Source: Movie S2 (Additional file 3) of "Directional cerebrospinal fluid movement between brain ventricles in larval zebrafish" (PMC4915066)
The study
The authors study how cerebrospinal fluid moves between the brain ventricles of living zebrafish larvae during developmental neurogenesis, using photoconvertible Kaede protein in the ventricles, and test possible roles of heartbeat and cilia.

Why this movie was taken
It examines cilia at the late larval stage (51 h post-fertilization); a companion movie covers 27 h. The fish are Tg(βact:Arl13b-GFP), in which GFP marks cilia throughout the animal; signal is shown in grey. Larvae were treated with 40 mM BDM for 10 min to stop the heart and keep them still, then imaged by light-sheet microscopy in 20 mM BDM and Tricaine at 57.22 frames per second; frames were registered. The paper imaged telencephalon, diencephalon/mesencephalon, rhombencephalon and spinal canal. The first and last frames show different fields, so the file probably joins several regions in sequence; neither frame carries a label, so which region is which is unsure. Playback speed is not stated; many frames are duplicates. No scale bar or clock is visible in those frames.

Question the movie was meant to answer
Do cilia in the brain ventricles and spinal canal move at this stage, and does this differ between regions?

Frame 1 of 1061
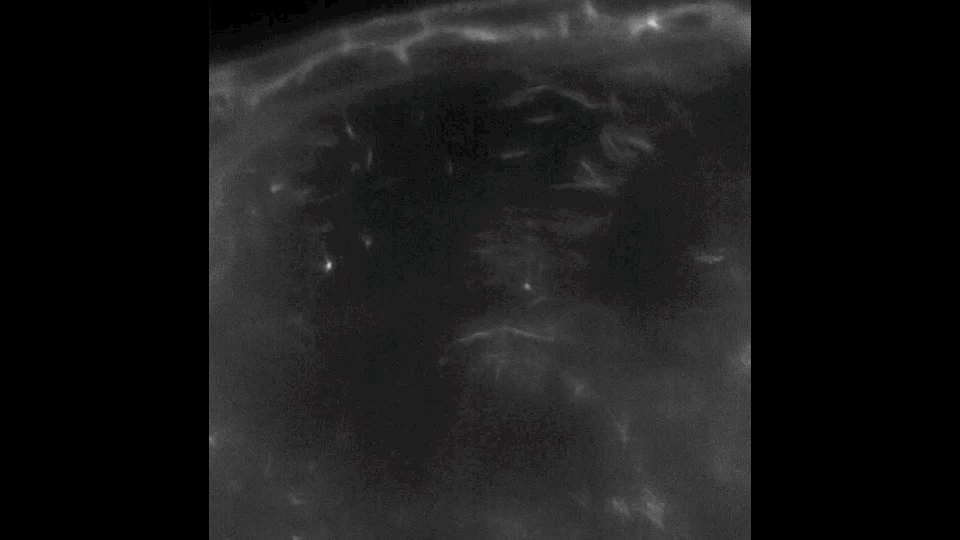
The ventricular lining of a larval zebrafish brain borders a cavity of cerebrospinal fluid, and its cells carry cilia that project into that fluid. Arl13b-GFP, a fusion to a small GTPase of the ciliary membrane, marks these cilia as thin streaks in and around the dark space, which is probably ventricular lumen. The outlines of the covering cells at the head surface also show, probably because some of the overexpressed fusion reaches ordinary plasma membrane.

Motile cilia bend when axonemal dyneins slide their microtubule doublets, and this can push fluid; primary cilia lack that drive and mainly sense. The heartbeat can also move the fluid by pulsing the tissue. BDM inhibits myosin-based contraction, so it removes the heart and body movement, while dynein-driven beating should be able to continue. The experiment can therefore ask which cilia move on their own.

At this moment the ciliated population looks mixed. Some cilia are short and crisp or appear as points, either because they are short or because they are seen end-on. Others form long, shallow arcs, and several spread into faint fans, as expected if they sweep during one exposure of at most about 17 ms. Defocus or overlapping cilia could look the same, so a single frame cannot establish beating.

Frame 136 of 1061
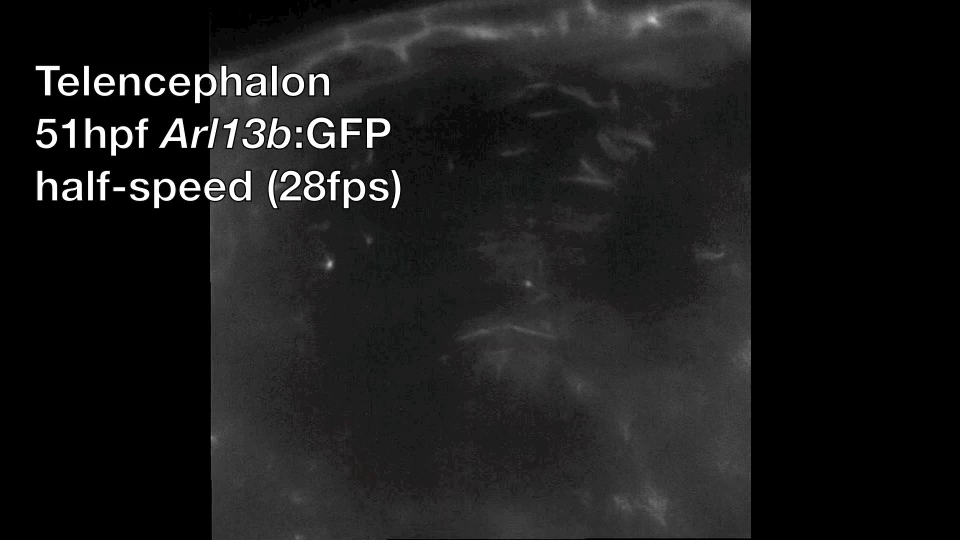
At least one long telencephalic cilium is beating in place. The movie's label now gives the region, at half speed, so each new image is probably one exposure and this stretch about 1.2 s of real time. The long profile under the head surface swings between shallow slope, angular step and S-shape from one image to the next. A steep segment at its far end flashes up again and again, about every fourth image. Nearby points, the two short streaks and the skin cell outlines show no such rhythm, so tissue movement cannot explain it.

With heart contraction suppressed by BDM, axonemal dynein is the likely motor, and an anchored basal body would keep the cilium in place as its shaft bends. The cluster below behaves differently: its loop, fans and V change only gradually. Those blurred fans may therefore be splayed or slightly defocused cilia, not sweeping ones. Activity looks patchy across the telencephalon. The apparent rhythm, near 15 per second, could be a faster beat undersampled, and without a tracer the images do not show whether fluid is moved.

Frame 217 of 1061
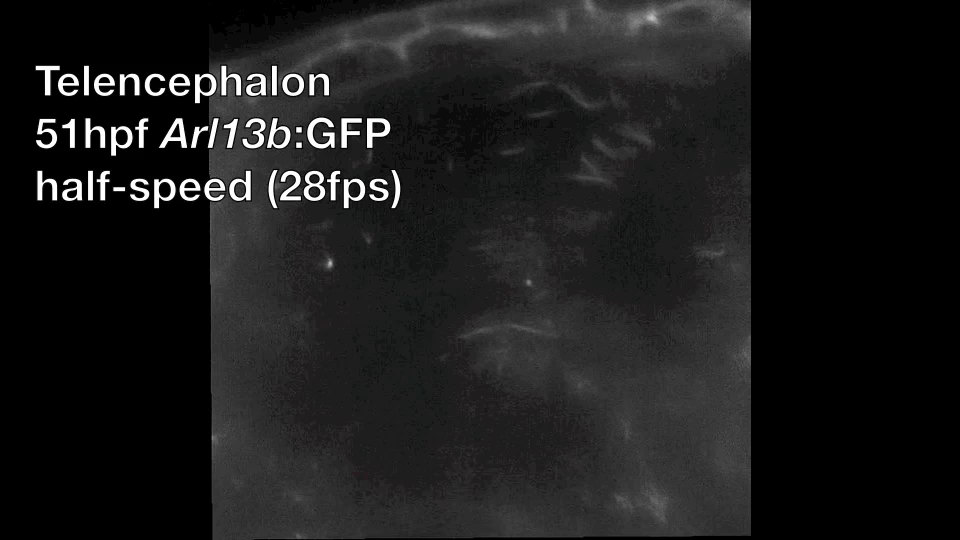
Beating continues under the head surface, and the long profile now shows how its bend moves. Its arched part stays nearly in place while the part beyond goes through shallow slope, angular step and smooth S-shape. Successive points along it reach their extremes one after another, in a fixed order. That is a travelling bend, the signature of dynein working along an anchored axoneme, and it would not come from heart pulsation or from the whole tissue shifting. Its direction stays open, because undersampling can reverse the apparent travel. The steep segment beside it keeps recurring. I earlier read that segment as the far end of the same cilium, but it may be a neighbour crossing it.

The cluster below does not share this motion. Its loop opens gradually into separate arcs above the V, over about a second and while the tissue creeps slightly toward the skin, so slow drift through the light sheet is the simplest cause. The two short streaks, the deep arc and the bright points do not beat either. Motility is therefore limited to very few of the cilia in view.

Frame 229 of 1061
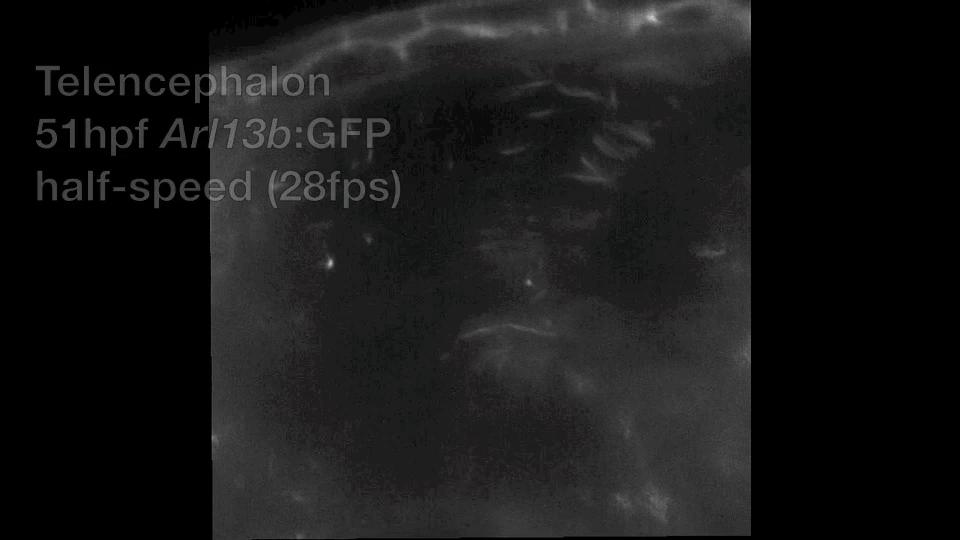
Cilia under the head surface go on beating: a steep segment beside the long profile appears, vanishes, returns bright and is fading again by the end, while the skin cell outlines hold still. Recurrence at one site fits an axoneme cycling through a bend, driven by dynein while the heart is suppressed, better than a focus drift. The steep segment recurs about every fourth new image, or 14 to 15 times per second at the stated imaging rate. A true beat above 40 per second would look the same, so this is only an apparent rate.

The long profile now breaks into two streaks with a gap between them, so a single S-bending cilium is no longer the only reading; neighbouring cilia could be overlapping. In the cluster below, the V, the arc and the fan keep their shapes through this interval, so they show no beating. The bright points, the two short streaks and the deeper long arc change little, so only the cilia nearest the head surface are active here.

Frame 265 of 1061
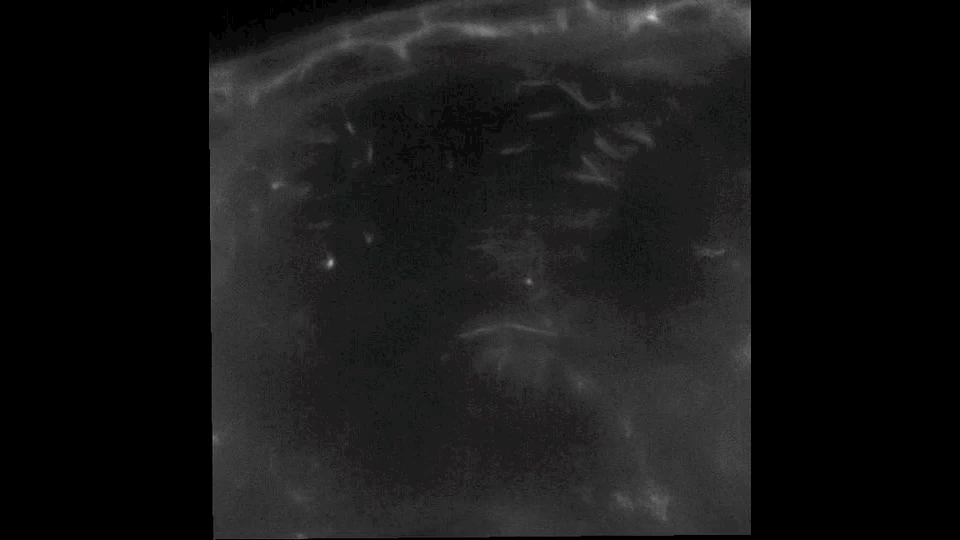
Cilia under the head surface keep beating from fixed sites, with no sign of slowing. The steep segment beside the long profile stands out, disappears, returns at a similar place, then tilts and shortens. It flashes up when the long profile is a deep S, but a few cycles later when the profile is a shallow slope. The two therefore slide out of step, so the steep segment is more likely a second cilium with a slightly different rhythm than the far end of the same shaft, although their ends cross in projection.

The cluster below, an arc, a fan and a V, holds its shape, so the beating does not spread to these neighbours. On the opposite side, now clear of the caption, short streaks and points hold their place and angle. One point has a faint, fuzzy tail, which is probably a shaft out of focus. The deep long arc stays still. In this plane, then, the telencephalon holds perhaps two beating cilia among many that do not beat.

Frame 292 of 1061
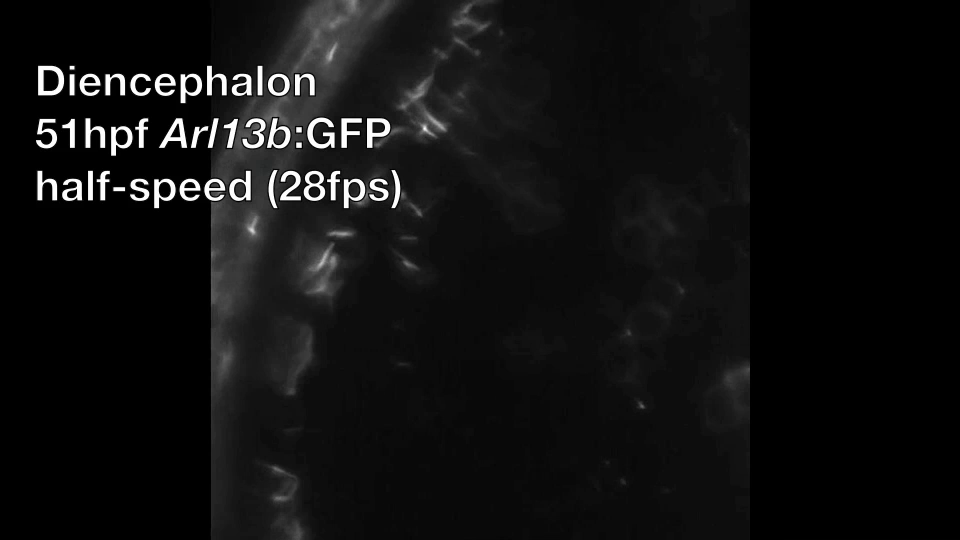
The view has moved to the diencephalon, so the differences from the last frame are between regions, not over time. Here many cilia lie in clusters along a strip just inside the skin, probably the ventricular lining, and several clusters appear to beat in place. The middle cluster shifts between forked streaks, hooks and a compact fan. The lowest one goes from a zigzag to stacked streaks, then to an open hook. The short forked streak in the covering tissue stays fixed, so tissue drift is unlikely to explain these changes, and axonemal dynein is again the likely motor while BDM holds the heart.

Points among the faint, ring-like cell outlines across the dark space barely change and may be primary cilia. The pale patch between the middle and lowest clusters has an edge that ripples, then smooths; it may be the envelope of fast-sweeping shafts. Whether each cluster is several single-ciliated cells or one multiciliated cell cannot be told here.

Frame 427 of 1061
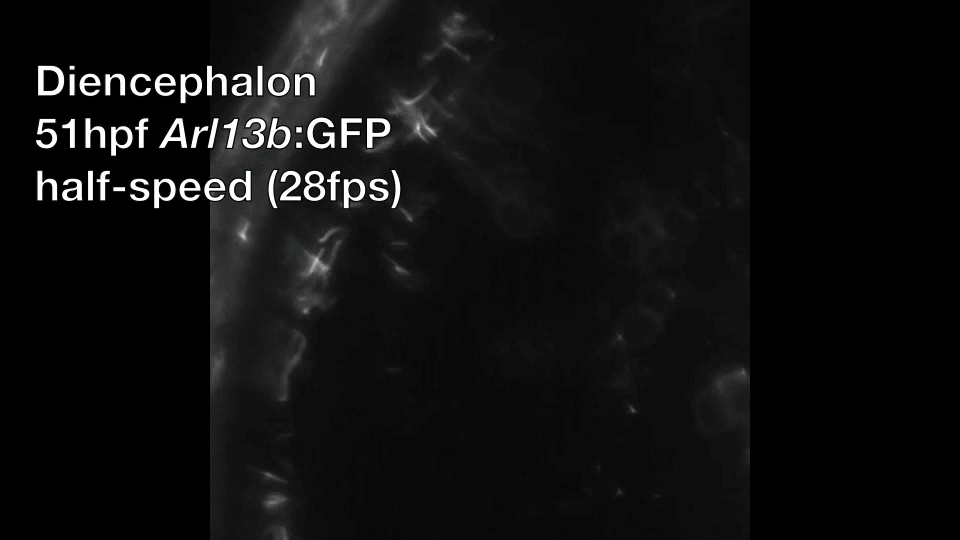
Diencephalic cilia keep beating from fixed sites along the presumed ventricular lining, and some shafts now look bent along their length rather than simply tilted. In the middle cluster, a short straight rod becomes an S, a hairpin and an S again, while the shafts below it pass through a long wave and a splayed tuft to a cross. Such alternating curvature fits dynein-driven bends travelling along an axoneme, although these views cannot show the direction of travel.

The pale patch below at times resolves into a thin, rippling line along its lumen-facing edge. I read it as an envelope of fast-sweeping shafts; one or a few long cilia lying along the lining, with out-of-focus signal behind, now seems as likely.

Three short streaks on the lumen side of the middle cluster keep their angles, as do points across the cavity. These share only a slight drift with the skin, so drift cannot explain the bending, and motility remains patchy here too.

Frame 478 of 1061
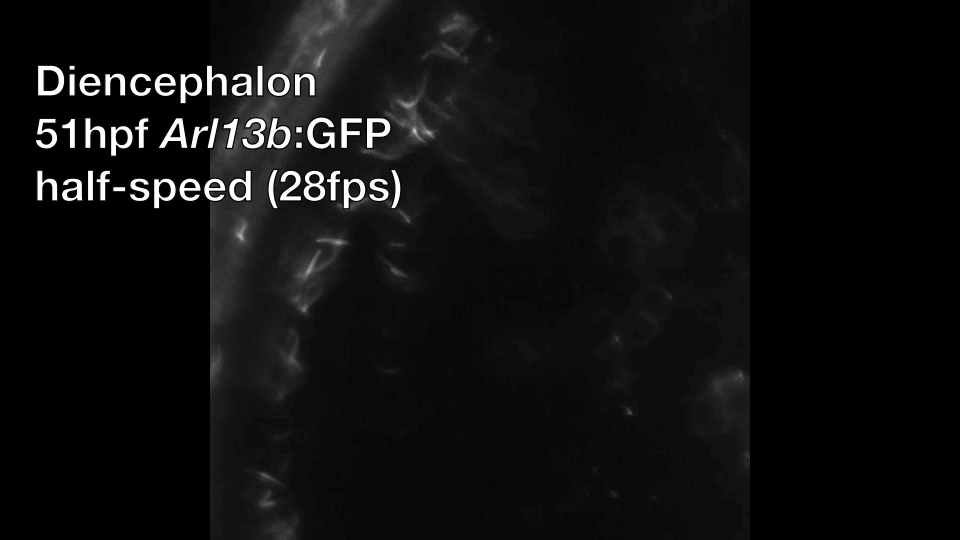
Diencephalic cilia keep beating, and much of the bending now seems to lie in the outer part of the shaft. At the top of the middle cluster, a flat rod gives way to a hook for several views and then returns. The end nearer the skin stays put, which fits an anchored basal body with dynein bending the axoneme beyond it, although the hook could be a second shaft curling over the rod. The cluster above also changes: one shaft extends as a long arc, shortens to a bright stub, then curves again, while the paired streaks just below it barely change. Motile and steady cilia therefore sit side by side.

The thin edge of the pale patch ripples, briefly reaches up toward the middle cluster, then breaks into crossing streaks and faint loops. This favours several long, overlapping cilia over my earlier reading of a fast-sweeping envelope. The lumen-side streaks still hold their angles, and neighbouring clusters show no obvious shared phase, though sparse sampling could hide one.

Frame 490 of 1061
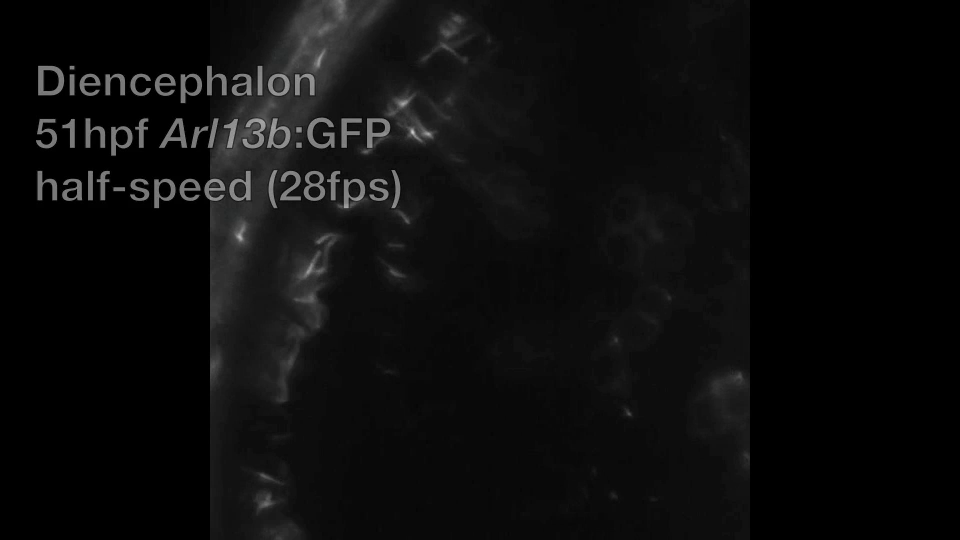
Diencephalic cilia keep beating, and neighbours seem to run on separate cycles. At the top of the middle cluster, the outer shaft goes from flat rod to hook, back to a shorter flat streak, then to hook again, fitting a repeating dynein-driven bend. In the cluster above, the long arc first straightens into a wave reaching toward the topmost cilia, then folds low and shortens to a streak. The hook appears both when this arc is extended and when it is short, so the two are not locked together, at least in these few views.

Along the pale patch, crossing streaks give way to a thin rippling line that nearly joins the lower end of the middle cluster. Its quick appearance again suits long cilia sweeping along the lining and into the light sheet. The topmost cilia also re-fork, so motility extends there. The paired streaks beside the arc, the lumen-side streaks and the points across the cavity hold still, arguing against tissue movement.

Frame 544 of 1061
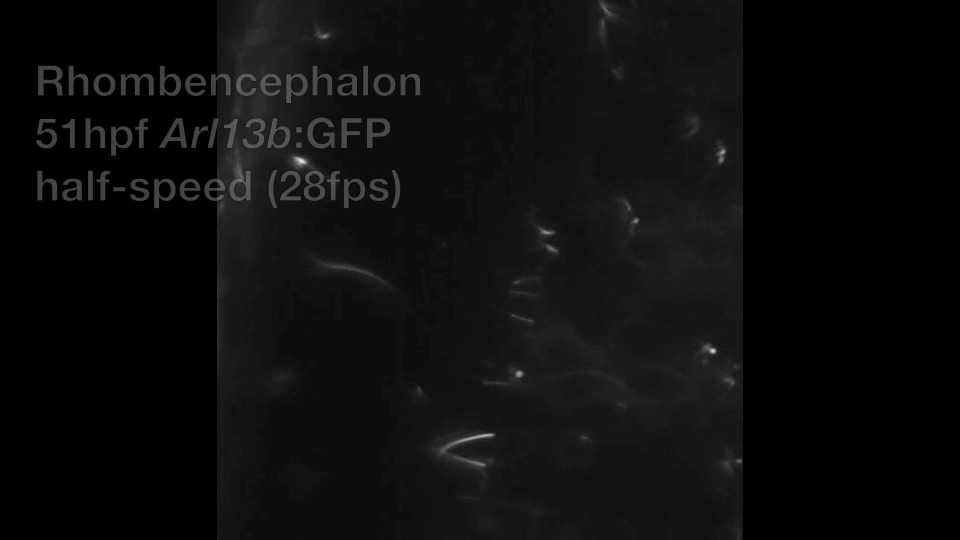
Diencephalic cilia keep beating until the view switches to the rhombencephalon. In the middle cluster, the outer shaft passes from rod to hook to fork, while shafts below spread into a long tuft. With the caption gone, a wave-shaped cilium above them shortens to a bright clump and then gives way to a zigzag, so active bending fills the gap between clusters. The lumen-side streaks hold still. Over this region's run, the topmost cilia and the long arc repeat about 17 times per second, but the middle shafts about 24. Undersampling may falsify both numbers, yet one shared rate would not look like two, so these neighbours are not beating in step.

The rhombencephalic cilia in this plane look sparser and mostly separate. A long arc lies just inside the skin, and short streaks and points sit along the opposite side, probably near the other ventricular wall. Over the first few images, the streaks and a sharp V-shaped pair keep their sites, and the arc changes only slightly. They may be immotile or slow. The contrast with the diencephalon is still tentative, and the light sheet may simply miss denser ciliated patches.

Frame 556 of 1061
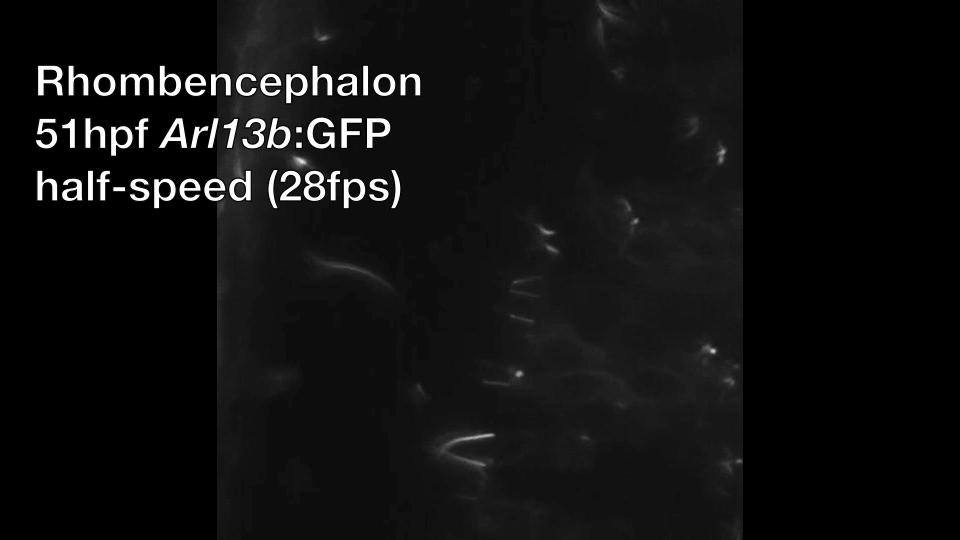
Most rhombencephalic cilia in this plane hold nearly still, as expected if they are immotile or move very little. Across four views, the long arc inside the skin keeps its curve, and the short streaks and points near the opposite wall keep their sites and angles, with differences no larger than flicker. I earlier allowed that fast beats might have been caught at similar phases. That is now less likely, because many separate cilia would have to coincide, and the same spacing showed clear bending in the telencephalon and diencephalon.

Many of the steady ones may be primary cilia lacking active dynein. The V-shaped pair remains ambiguous: its arms barely move, but its blurred, lumen-facing apex looks slightly more rounded in the last view. Two shafts from the wall may meet there with slightly wavering tips, or one shaft may be folded. The interval is short, and beating patches could lie outside this light-sheet plane.

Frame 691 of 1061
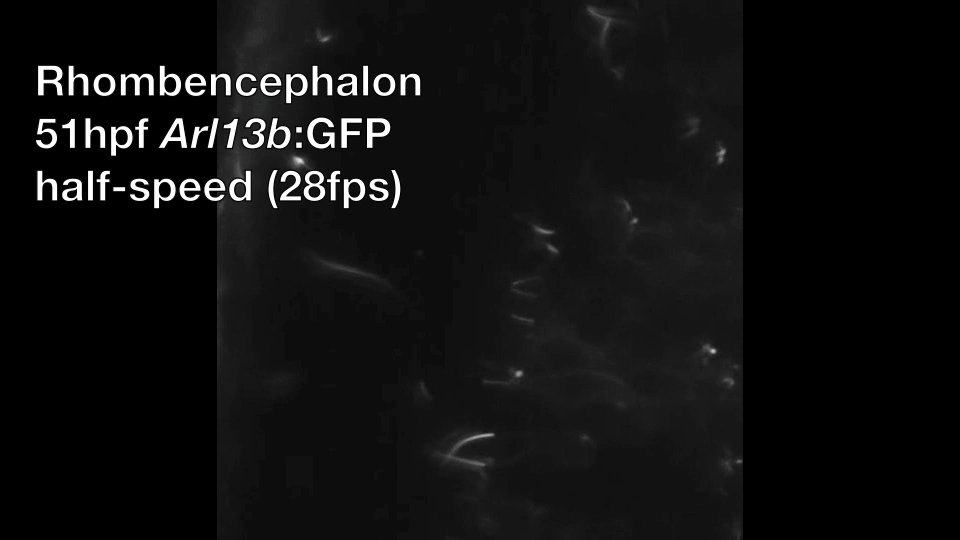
A few long rhombencephalic cilia are changing curvature, slowly compared with a beat, while most cilia in view still hold their positions and angles. In the V-shaped pair, the wall-side ends stay fixed. The upper shaft first kinks and relaxes within a fraction of a second, then curves down until it crosses the lower one, whose tip now extends past the crossing. This favours two separate cilia over one folded shaft. In the forked group farther along the wall, the stem fades almost out of view, returns and joins the bar to make a T. The long arc inside the skin straightens and dims.

I described the arc and this plane as nearly still, which holds only for short intervals. Across about 1.2 s of real time there is one kink and a few slow bends, with no repeated cycle like those in the diencephalon. Closely spaced images show small steps, so a fast beat sampled in step is unlikely. Flexible, non-beating shafts may be passively bent by slow fluid movement or may tilt through the light sheet; weak dynein activity remains possible. The steady points and short streaks argue against bulk tissue drift.

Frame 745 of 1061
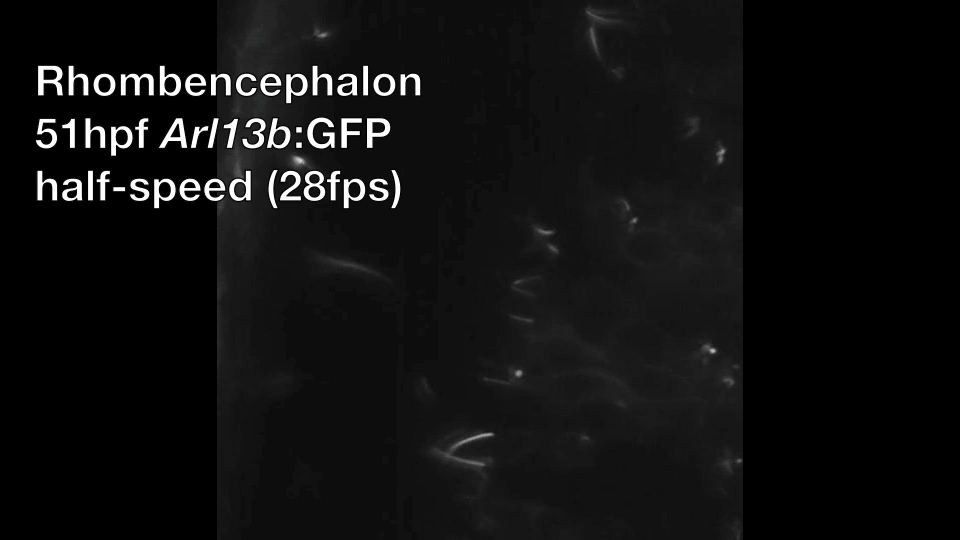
The few flexible rhombencephalic cilia keep changing shape slowly, and the clearest change is now in the T-shaped group. Its stem parts from the bar, brightens and swings to the opposite tilt, so the group is two separate cilia overlapping in projection, not one branched structure. The brightening suggests that the stem is tilting into the light sheet. In the crossing pair, the upper shaft first holds its curve, then its outer part straightens and fades a little, while its wall-side end stays fixed. The lower shaft remains nearly straight.

The upper shaft therefore partly returns toward its earlier shape, but gradually and only once, with no repeated cycle like those in the diencephalon. Passive flexing in slowly moving fluid still seems likely, with weak dynein activity possible; the fading could also mean that the outer shaft tilts out of the light sheet. The long arc changes only subtly, and the short streaks and points along the wall keep their places and angles, so most cilia in this plane still show no beating.

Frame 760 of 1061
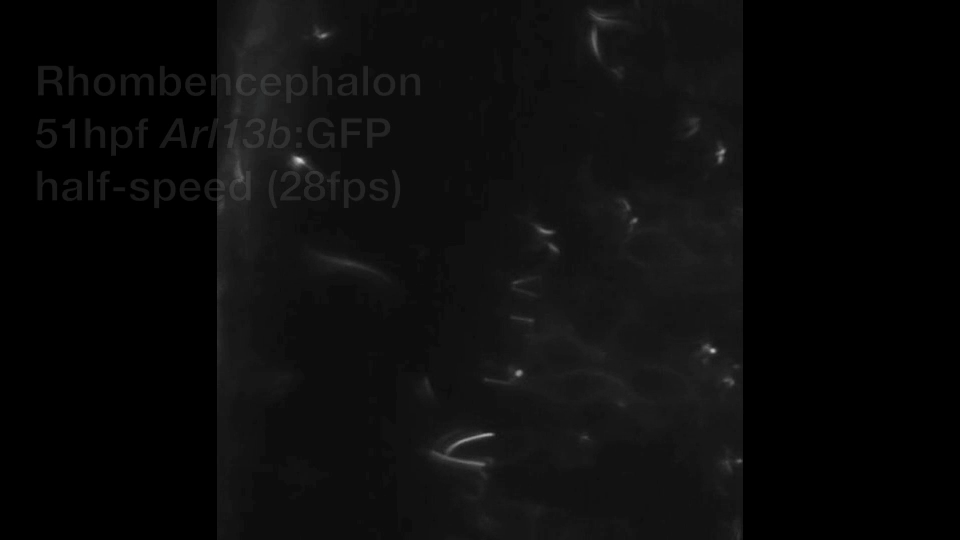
Most rhombencephalic cilia in this plane show no clear new movement over this short interval. The upper shaft of the crossing pair keeps its curve over the nearly straight lower one, and the long arc, short streaks and points hold their places and angles. Only the detached stem beside the bar keeps turning: it swings from a thin slant to a shorter, thicker upright streak, step by step and without reversing. Such a steady turn over about an eighth of a second fits slow passive flexing or tilting better than sustained dynein-driven beating, since diencephalic cilia pass through several poses in as few images. Weak activity remains possible.

As the caption fades, a bright point with a short tail and a thin streak become clearer near the skin; they were uncovered, not newly formed. Faint cell outlines behind the wall and a dim line beside the upper shaft also sharpen at the end, probably through image compression, so I would not read them as movement. The dim line could be another cilium slightly out of focus.

